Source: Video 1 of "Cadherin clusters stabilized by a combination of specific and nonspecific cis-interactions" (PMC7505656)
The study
The authors tether purified E-cadherin extracellular domains by histidine tags to a fluid supported lipid bilayer (no cells, no opposing membrane). They use single-molecule FRET, tracking and simulations to ask whether and how the proteins associate sideways, comparing wild-type with the cis-interface mutant L175D at different surface coverages.

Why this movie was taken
It is a raw segment of the high-coverage wild-type condition (about 1,400 E-cad/µm²). Most molecules are unlabelled and invisible; a very sparse fraction carries the donor dye Alexa 555 and a larger fraction the acceptor Alexa 647. Prism-based TIRF with 532 nm light excites the donor. Left panel: donor emission. Right panel: acceptor emission from the same area, where signal is used to report energy transfer from a nearby donor. Greyscale; scale bar 10 µm. Acquisition was 50 ms per frame and the clip is described as 30 s; the file's frames include repeats, so exact spacing per file frame is unsure. Some bright donor-channel spots can be contaminants or bilayer defects.

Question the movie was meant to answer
How do individual labelled E-cadherin molecules move on the bilayer, and do signals appear in the donor channel, the acceptor channel or both over time?

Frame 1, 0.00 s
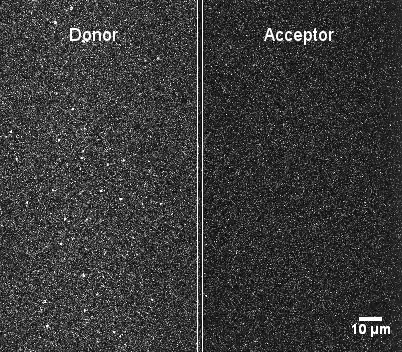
E-cadherin extracellular domains stand on a fluid lipid bilayer, held by histidine tags and free to diffuse in two dimensions. In cells, cadherins on opposing membranes bind in trans, while neighbours on one membrane can associate sideways in cis. With no opposing membrane here, trans adhesion between two surfaces is ruled out, so lateral encounters can be studied alone. From structural work, the cis contact is asymmetric, joining the EC1 domain of one molecule to the EC2 region of the next, where L175 sits; it is very weak in solution, so confinement and crowding on a membrane should matter.

At about 1,400 molecules/µm², neighbours average roughly 27 nm apart, well beyond the few nanometres over which Alexa 555 passes energy to Alexa 647. Acceptor signal should therefore mark close approach, though not necessarily direct binding.

The bilayer in view carries over ten million cadherins, yet only a few dozen separate donor spots stand out, as sparse labelling predicts. They are scattered without obvious large clusters, but unlabelled partners would be invisible. No acceptor spot rises convincingly above noise, so most visible donors probably lack a nearby excitable acceptor now; they could still be bound to dark partners. One frame cannot separate mobile cadherins from fixed contaminants or defects.

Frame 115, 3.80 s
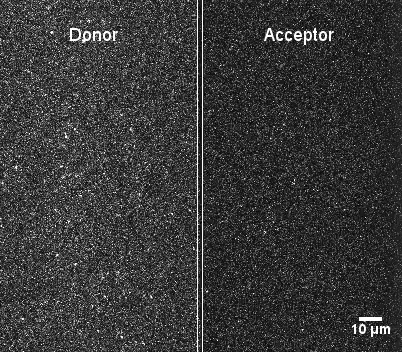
Most bright labelled cadherins are slow, and they are lost gradually rather than all at once. Of 21 bright donors at the start, 15 still show a donor within about 1.3 µm after 1 s, 10 after 2 s and 5 at 3.80 s, well above chance. Donors that can be followed spread as a random walk at roughly 0.1 µm²/s, where a lone tethered protein on a fluid bilayer would typically move nearer 1 µm²/s. Cis contacts with dark neighbours would add drag this way, but crowding could too, and fast molecules blur and are easily missed. Losses may be bleaching, blinking or unbinding of the tag. Donors at the lower left, at the right edge and beside the donor label do not move, so they are more likely contaminants or defects.

Faint acceptor signals already recur at the same places for seconds. One near the middle of the bilayer wanders up to about 2 µm without a clear donor, so it is not pinned. Another, in the lower part just right of centre, shifts about 2 µm together with a donor at the matching position. Moving signal in both channels is what energy transfer within a slow assembly should give, though a contaminant emitting in both remains possible.

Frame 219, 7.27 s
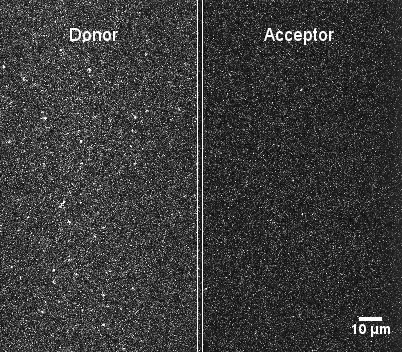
The labelled cadherins that last through this interval are either fixed or slowly wandering. Of seven donors followed throughout, three stay within about half a micrometre and four drift more than a micrometre. Such drift, near 0.1 µm²/s, is what a cadherin linked to several dark partners should show, because each extra lipid anchor adds drag; crowding could contribute. The fixed ones suit pinned proteins, defects or contaminants. Many other donors are lost within a second. More donors stand out at 7.27 s than at 3.80 s, probably sampling and noise rather than a rise in protein. One donor signal is elongated at 7.27 s only: two labels closer than the optics resolve, or one moving during the exposure.

An acceptor point in the upper bilayer was dim at first and roughly doubles in brightness at about 6.0 s, without moving and with no donor at the matching position. That suits a fixed, directly excited Alexa 647 or contaminant better than a cadherin pair. By contrast, the acceptor signal near the middle keeps wandering by over a micrometre, also without a donor, and the two-channel signal in the lower bilayer drifts about 1.5 µm with donor and acceptor still together. The last remains the best candidate for energy transfer.

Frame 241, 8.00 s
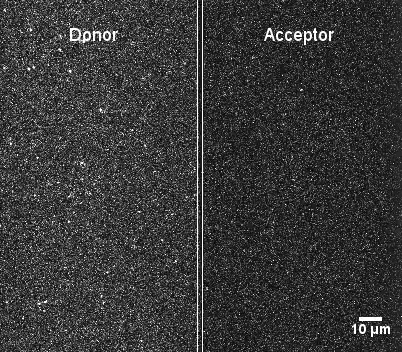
The slow labelled cadherins now form a substantial group: 17 donors can be followed through the whole 0.7 s, ten of them within about half a micrometre. A freely diffusing tethered protein, at roughly 1 µm²/s (typical of fluid bilayers), would probably move over a micrometre in that time. Diffusion at 0.1 µm²/s would give only about half a micrometre, so small displacements here cannot separate a slow assembly from a pinned protein. Three donors do move more than a micrometre. Two donors in the upper left lie about 2 µm apart, too far to be bound directly to each other. The earlier elongated donor signal vanished by the next view, so it gives no evidence of a lasting pair.

The upper acceptor point stays lit in place to 8.00 s, varying in brightness, with no donor at the matching position; a fixed, directly excited dye fits that best. The wandering acceptor signal near the middle is also present throughout, again without a donor. In the lower bilayer, donor and acceptor signals still coincide where they have drifted together, the acceptor dimmer and at times lost in noise. Energy transfer in a slow cis assembly could produce that, but one example cannot exclude a contaminant.

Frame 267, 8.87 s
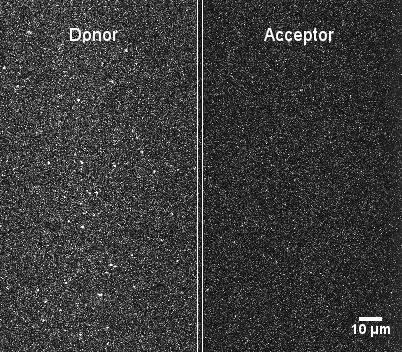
Eighteen labelled cadherins can be followed through the whole interval, twelve of them within about half a micrometre, so slow or held donors dominate what is visible. Two donors in the upper bilayer keep their places from 8.00 to about 8.57 s, then are lost; others appear partway through and stay put for about 0.3 to 0.4 s. Temporary cis capture by dark neighbours in a slow assembly would probably give such pauses, but so would membrane defects or nonspecific sticking.

One fixed donor site near the middle, already lit when the interval begins, now also shows acceptor signal at the matching position, becoming clear from about 8.0 s. The donor does not visibly dim. Arrival of an acceptor-labelled neighbour could do this, but a two-channel contaminant or a partly hidden earlier signal is possible, and the site never moves.

When the two upper donors disappear, no convincing acceptor signal rises at the matching positions; bleaching, blinking or release into faster diffusion fits better than energy transfer. The upper acceptor point stays lit without a donor, which keeps a pinned dye or contaminant likely. The acceptor near the middle wanders by under a micrometre, still without a donor, and the drifting two-channel signal in the lower bilayer persists.

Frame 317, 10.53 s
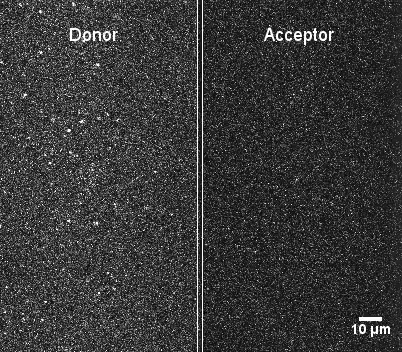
Several labelled cadherins now stay traceable for the whole 1.7 s, longer than the pauses noted earlier. Thirteen donors last throughout: six stay within about half a micrometre, while the rest creep, three of them by a micrometre or more. One in the left half of the bilayer drifts about a micrometre and is still present at 10.53 s. Another moves about 1.5 µm while the fixed sites stay put, so stage drift cannot explain it. Slow but continuing motion is what a cadherin linked in cis to several dark partners should show, because each added lipid anchor increases drag; crowding could contribute. The truly fixed donors could still be pinned.

The upper acceptor point is lit throughout, brightest around 10.3 s, still without a donor, so a fixed, directly excited dye remains likely. A second acceptor point appears beside it at about 9 s. The unpartnered acceptor near the middle wanders about 1.4 µm, so it cannot be a pinned dye; a slow assembly carrying Alexa 647, excited directly or by a donor too strongly quenched to see, would fit. In the lower bilayer, donor and acceptor remain together while moving about half a micrometre. Donor losses again bring no matching acceptor rise.

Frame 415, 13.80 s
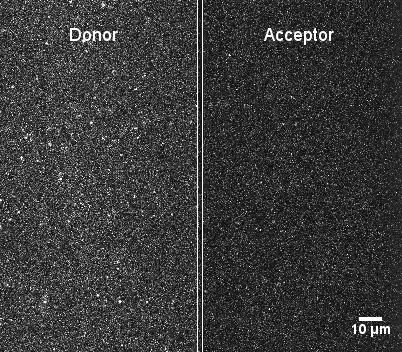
Slow creeping is now the common behaviour among long-lived labelled cadherins, not an exception. Of ten donors followed through the whole 3.3 s, seven drift more than a micrometre and only three stay within about half a micrometre. One in the left part of the upper half creeps about 2 µm before it is lost at around 13.5 s. Followed donors spread at roughly 0.2 µm²/s, where free diffusion near 1 µm²/s would give over 3 µm in 3 s. Gradual movement argues against pinning and suits extra drag from several cis-linked dark partners, though crowding could also slow them. Many shorter-lived donors are lost within half a second.

Acceptor signal is sparse but not brief. The unpartnered acceptor near the middle wanders nearly 3 µm and is present throughout, so it is a mobile object. The two-channel signal in the lower bilayer drifts about 1.7 µm with donor and acceptor still superimposed, as energy transfer inside one slow assembly would predict. The fixed two-channel site near the middle and the fixed upper acceptor also persist. The creeping donor is lost without a matching acceptor rise, favouring bleaching, blinking or release. Cis contact is therefore supported at one moving site but not proved.

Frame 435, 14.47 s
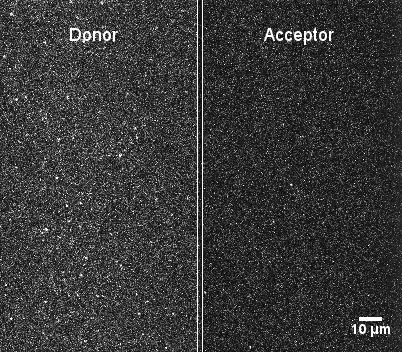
Labelled cadherins look largely held over this short interval: 25 donors can be followed for the full 0.67 s, 18 of them within about half a micrometre. Slow diffusion at 0.1 to 0.2 µm²/s would move a molecule only about 0.5 to 0.7 µm in that time, so lack of visible creeping does not mark a donor as pinned. Other donors, such as a group in the middle-left that holds for about 0.1 s, are soon lost. Cis contacts with dark neighbours would probably slow molecules for differing times, because weak individual contacts break and re-form and larger groups escape more slowly; sticking and crowding remain alternatives. Sudden losses could be bleaching, blinking or faster motion.

The fairly bright acceptor point at 14.47 s is the slowly wandering signal near the middle of the bilayer, which moves about 1.2 µm during the interval. It is therefore a persistent mobile object, not noise or a new arrival. No convincing donor lies at the matching position, so it is either Alexa 647 excited directly in a slow assembly or a donor quenched almost completely by efficient transfer. The two-channel signal in the lower bilayer is still present, with its acceptor intermittent.

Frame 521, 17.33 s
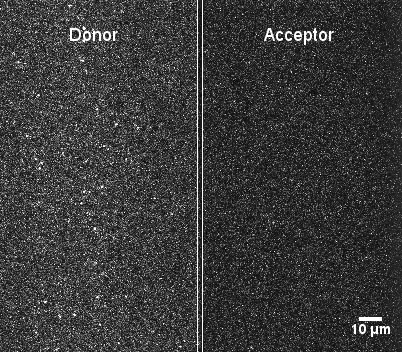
Most labelled cadherins that survive this interval creep rather than sit still. Of eleven donors followed for the full 2.9 s, seven shift more than a micrometre, by up to about 2 µm, and four stay within half a micrometre. A donor in the left-middle of the bilayer, for example, makes small back-and-forth shifts. Cis contacts with dark neighbours would probably produce this mix: a molecule held by several weak bonds moves little until enough of them open. Crowding could also slow the creepers, while defects or sticking suit the fixed ones.

The acceptor signal near the middle remains lit to 17.33 s and wanders over about 2.6 µm, still without an obvious donor, so neither noise nor a pinned Alexa 647 explains it. In the lower bilayer, the donor of the drifting two-channel signal persists while its acceptor fades to about half, with no matching donor brightening. Partial acceptor loss or a change in spacing could do this, but a clear gain in donor light, expected when transfer stops, is missing. A fixed acceptor site near the middle, with a faint donor at the same place, goes dark in both channels at about 15.0 s. Loss of the donor would darken both; so would a contaminant going dark.

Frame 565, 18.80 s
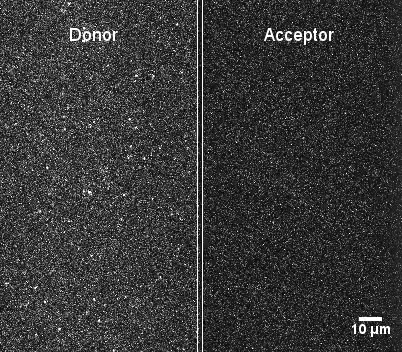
Labelled cadherins again mix fixed and creeping behaviour: of 18 donors followed for the full 1.5 s, seven move more than a micrometre and seven stay within about half a micrometre. Near the middle of the bilayer, two donors about 2 µm apart are both lit through the interval, one steady and the other varying in brightness. That spacing is far too large for direct contact. Both could sit in one extended cis-linked assembly of dark cadherins, but two separately held molecules or a defect fit at least as well. The slow left-middle donor lasts only to about 17.57 s, and another near it is lost at about 18.07 s. Cis bonds opening could release such molecules into faster diffusion, though bleaching looks the same.

The acceptor signal near the middle wanders about 1.5 µm without a clear donor, so it is mobile. The fixed acceptor point in the upper bilayer is dimmer but still present, and the second point beside it goes dark at about 18.4 s; both suit immobile dyes. In the lower bilayer, the two-channel signal keeps its donor while its acceptor is weak. None of these shows a donor dimming as an acceptor brightens, which would be the clearest sign of a pair forming.

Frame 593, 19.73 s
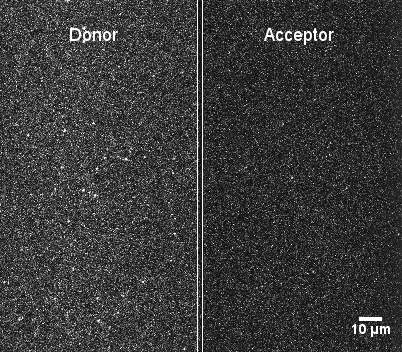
Labelled cadherins near the middle of the bilayer show why fixed and slow are hard to separate. One of the two donors there keeps its place but varies strongly in brightness, so it often drops near the noise. The other, about 2 µm away, stays steadily lit and shifts by about half a micrometre. The first suits a pinned cadherin, a contaminant or a defect; the second could be a slow assembly of cis-linked cadherins. Across the bilayer, 25 donors last the full 0.9 s: 14 stay within about half a micrometre and six move more than a micrometre. One donor by the lower left edge shifts about a micrometre, so it is not simply a blinking fixed site. Slow diffusion near 0.1 to 0.2 µm²/s gives this spread without needing separate trapped and free groups.

The acceptor point in the middle-left at 19.57 and 19.73 s is the same wandering acceptor signal, which has moved nearly a micrometre over the interval and still lacks a clear donor. In the lower bilayer, the acceptor of the drifting two-channel signal has strengthened again and lies on its donor. Energy transfer within one slow assembly fits that pairing best, but direct excitation and contamination are not excluded.

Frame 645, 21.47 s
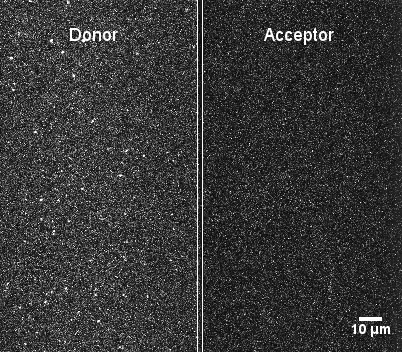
Labelled cadherins continue to wander slowly. Of 13 donors followed for the full 1.7 s, three stay within about half a micrometre and the other ten move farther, three by more than a micrometre. The steady donor near the middle of the bilayer creeps about a micrometre, away from the variable fixed donor beside it, so these two are not locked together. Other donors pause more briefly: one in the upper left stays within about half a micrometre from 20.60 to 21.47 s, and another nearby holds from 19.73 to 20.30 s, then is lost. Cis contacts opening and closing with dark neighbours could give such pauses, but brief sticking fits as well.

By 21.47 s several donors stand out in the upper left that were not evident at 21.17 s. They are micrometres apart, so this is probably chance arrival or recovery from dark states, not an assembly forming.

The middle-left acceptor signal remains lit and wanders about 1.3 µm without a donor, so a pinned dye does not explain it; a slow assembly carrying Alexa 647 is likelier. A fixed acceptor site farther right relights at about 20.7 s, with a faint donor at the same place. The drifting two-channel signal in the lower bilayer persists, donor and acceptor together.

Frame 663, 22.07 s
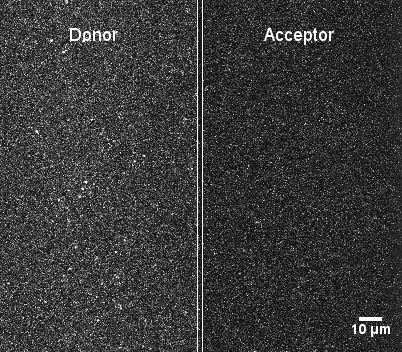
A brief signal in both channels gives the clearest short-lived candidate so far for two cadherins close together. At about 21.9 to 22.1 s, left of centre and roughly 10 µm from the middle-left donor group, a donor and an acceptor light up at the same place, stay for about 0.2 s and fade together. A donor beside an excitable acceptor would do this if it entered, bleached or left; a mobile contaminant emitting in both channels would look the same.

The middle-left group of labelled cadherins stays slow, with some members dimming and relighting. Its members are a few micrometres apart, which rules out direct cis contact between them. They could share a large assembly of dark cadherins, but separate slow molecules would look the same. Over the bilayer, 22 donors last the full 0.6 s, 19 within about half a micrometre, which slow diffusion predicts over so short a time.

The acceptor seen at 21.77 and 21.87 s is the persistent wandering signal. It lies over 5 µm from the steady bright donor of the group, so it is not that donor's partner. The drifting two-channel signal in the lower bilayer also remains.

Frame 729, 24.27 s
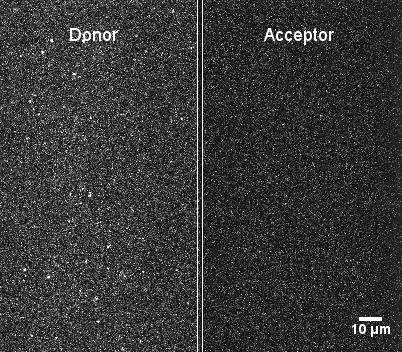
The labelled cadherins in the middle-left group do not behave as one slow unit. Two members are lost by about 22.7 s and another by about 23.6 s, while the bright one stays lit within about half a micrometre to 24.27 s and a fixed, variable neighbour also remains. This weakens the idea of a shared assembly; separate slow molecules or sticky sites fit better. Elsewhere, eleven donors last the full 2.2 s: six drift more than a micrometre and three stay within half a micrometre. Several others appear at new places, hold for about 0.4 to 0.7 s, and are lost. Short-lived cis bonds to dark neighbours would probably produce such pauses. A donor in the upper left moves less than a micrometre, slow enough to be pinned or held.

The brief two-channel signal does not return. The wandering acceptor near the middle persists and covers about 2 µm, still without a donor. In the lower bilayer, donor and acceptor signals drift together by about a micrometre. A fixed site near the middle lights up in the donor at about 23.4 s, with acceptor signal at the same place soon after. Persistent two-channel signal is therefore present, but only at a few sites; cis contact with unlabelled partners would not show.

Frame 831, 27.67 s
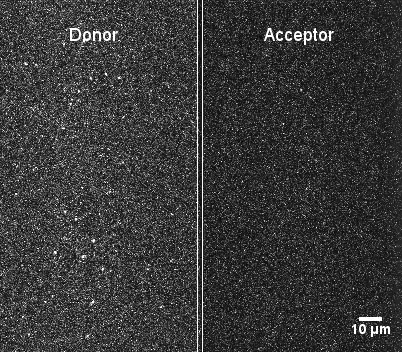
A fixed site left of centre loses its donor and its acceptor signal together at about 25.0 s, after both had been lit since early in the movie. If the acceptor glows only because of its donor, losing the donor should darken both, as seen. A contaminant emitting in both channels would behave alike, and the site never moved, so this is not evidence for mobile cis pairs.

Labelled cadherins elsewhere show long holds and creeping. In the lower-middle bilayer, two donors about 8 µm apart keep their places from 25.40 to 27.10 s, then one is lost; they are held separately. The upper-left donor that looked pinned shifts about 1.6 µm before it is lost after 27.3 s, so it was slow rather than fixed. Several weak cis contacts to dark neighbours could hold molecules this way, but so could crowding or sticking. A lower-left donor brightens and elongates briefly at 26.53 s, as a second label passing nearby or motion during exposure would cause.

The fixed acceptor point in the upper bilayer brightens again at about 26.0 s and stays bright to 27.67 s, with no donor: a fixed, directly excited dye fits best. The mobile acceptor near the middle persists, and the two-channel signal in the lower bilayer drifts about 2 µm with donor and acceptor together.

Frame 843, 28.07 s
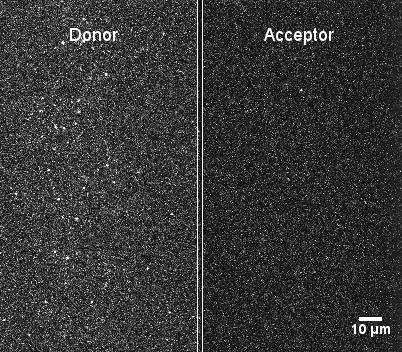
Labelled cadherins barely move over this short interval: 23 donors can be followed for the full 0.4 s, and 22 of them stay within about half a micrometre, including one in the upper middle and one near the left edge. Free diffusion at about 1 µm²/s would typically carry them over a micrometre. Diffusion at 0.1 µm²/s would move them only about 0.4 µm, so this stillness rules out fast motion for these donors but cannot tell slow cis assemblies from sticking or defects. A donor about 6 µm from the upper-middle one holds until 27.87 s and is then lost, with no matching acceptor rise, so release, bleaching or blinking fits better than energy transfer. A few diffuse donor signals last only a frame or two, probably fast cadherins smeared during exposure.

The upper acceptor point stays bright in place without a donor, as a fixed, directly excited Alexa 647 would. The acceptor near the middle also persists without a donor. In the lower bilayer, donor and acceptor signals still lie together at the site they have drifted to, and a fixed site near the middle also shows both. Energy transfer could explain these two, but only the drifting one argues against a pinned contaminant.

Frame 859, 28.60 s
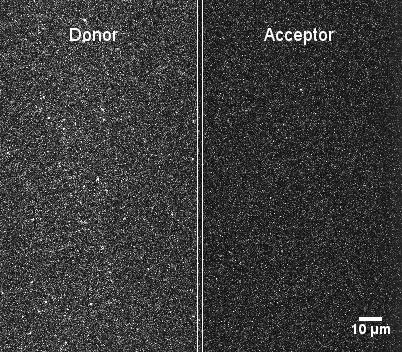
Labelled cadherins keep turning over against a background of slow donors, with no sign of a large cluster forming. Seventeen donors last the full 0.5 s, 13 of them within about half a micrometre, as slow diffusion or holding would give. The bright donor in the middle-left of the bilayer shifts by about 0.7 µm, so it is probably not pinned. A neighbour about 8 µm away appears by 28.33 s and then moves by no more than about 2 µm. A third donor, to their right, holds only from 28.33 to 28.43 s before it can no longer be followed. Cis contacts with dark partners could give such different holding times, but so could crowding and sticky sites.

Lower down, three donors held through 28.23 s are missing by 28.33 s. They are micrometres apart, so separate release or dye losses are likelier than one complex dissolving, and no matching acceptor rise accompanies them.

The upper acceptor point remains bright and fixed without a donor, again favouring a directly excited Alexa 647. The mobile acceptor near the middle stays lit and hardly moves in this half-second. In the lower bilayer, donor and acceptor of the drifting signal are both present together, the best sign here of possible energy transfer.

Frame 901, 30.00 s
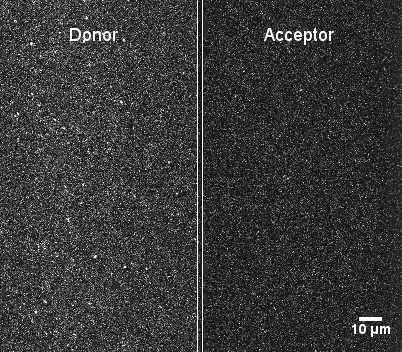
Labelled cadherins end the movie mostly slow, with a few fixed sites and no large cluster visible. A donor in the lower middle of the bilayer appears by about 29.0 s and stays within a fraction of a micrometre to 30.00 s. The bright middle-left donor creeps about a micrometre, and another near the top shifts by a similar distance. Such slow movement suits extra drag from cis-linked dark neighbours, though crowding is possible. Several donors stand out in the middle-left at 29.77 s, but most are missing by 30.00 s; they are micrometres apart, so not one complex.

The fixed site left of centre that had gone dark relights in donor and acceptor together between about 29.2 and 29.4 s. An acceptor dependent on its donor would do this, but so would one blinking contaminant. The upper acceptor point stays lit without a donor, as an immobile, directly excited Alexa 647 would.

Two mobile signals also last to the end: the wandering acceptor near the middle, without a donor, and the drifting signal in the lower bilayer. The latter's donor and acceptor have moved together throughout, so close neighbours within one slow assembly are a real possibility. Telling cis binding from crowding or contamination needs many trajectories and the L175D comparison.

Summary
E-cadherin extracellular domains, held on a fluid bilayer by histidine tags, diffuse in two dimensions and meet sideways, with no opposing membrane to bind in trans. Each cis contact is known to be weak, so slowing probably needs several contacts, mostly with unlabelled neighbours. The visible donors are mainly slow. Of 21 bright ones at 0.00 s, 15 were still near their places after 1 s, 10 after 2 s and 5 at 3.80 s. Followed donors spread as a random walk at roughly 0.1–0.2 µm²/s, an estimate biased toward slow, sharp spots. Most long-lived donors creep: seven of ten moved over a micrometre at 10.53–13.80 s. Several sites never move, such as one at the lower left lit throughout, and suit pinned proteins, contaminants or defects. Members of a slow group were lost at different times (22.07–24.27 s), arguing against one shared assembly. No large cluster became visible, though dark partners would not show.

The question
Labelled cadherins mostly creep or hold; fast molecules may be blurred and missed. Signals appear in the donor alone, the acceptor alone and both. Typical donors leave only about 6% as much signal in the acceptor channel, as spectral leakage would. Three long-lived objects show far more: two fixed sites and one that drifts for the whole 30 s with donor and acceptor together. A brief two-channel flash came at 21.9–22.1 s. When donors were lost, acceptor signal did not rise. These are candidates for energy transfer, not proof of cis binding. In the paper's L175D clip, bright donors stayed near their places about half as often over one second, which fits cis contacts slowing the wild type; single clips cannot settle it.

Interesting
1. In the lower bilayer, donor and acceptor drift along the same path of several micrometres (0.00–30.00 s). Close neighbours in one slow assembly are plausible (moderately sure); a contaminant emitting in both channels is the alternative, and surviving 30 s is long for single dyes. Bleaching the acceptor with red light should brighten the donor if energy is transferred.

2. An acceptor near the middle wanders within about 6 µm for 30 s without a clear donor. It is mobile, so it is not a pinned dye (sure); whether it is directly excited Alexa 647 in an assembly or a strongly quenched donor is open. Alternating green and red excitation would tell. A separate upper acceptor never moves and changes brightness in steps (about 6.0 and 26.0 s), as an immobile emitter would.

3. One fixed site left of centre darkened in both channels at about 25.0 s and relit in both near 29.3 s. Acceptor light that depends on a donor would do this, as would a blinking contaminant (unsure). Imaging the bilayer before adding protein, and samples with donor only or acceptor only, would separate them.

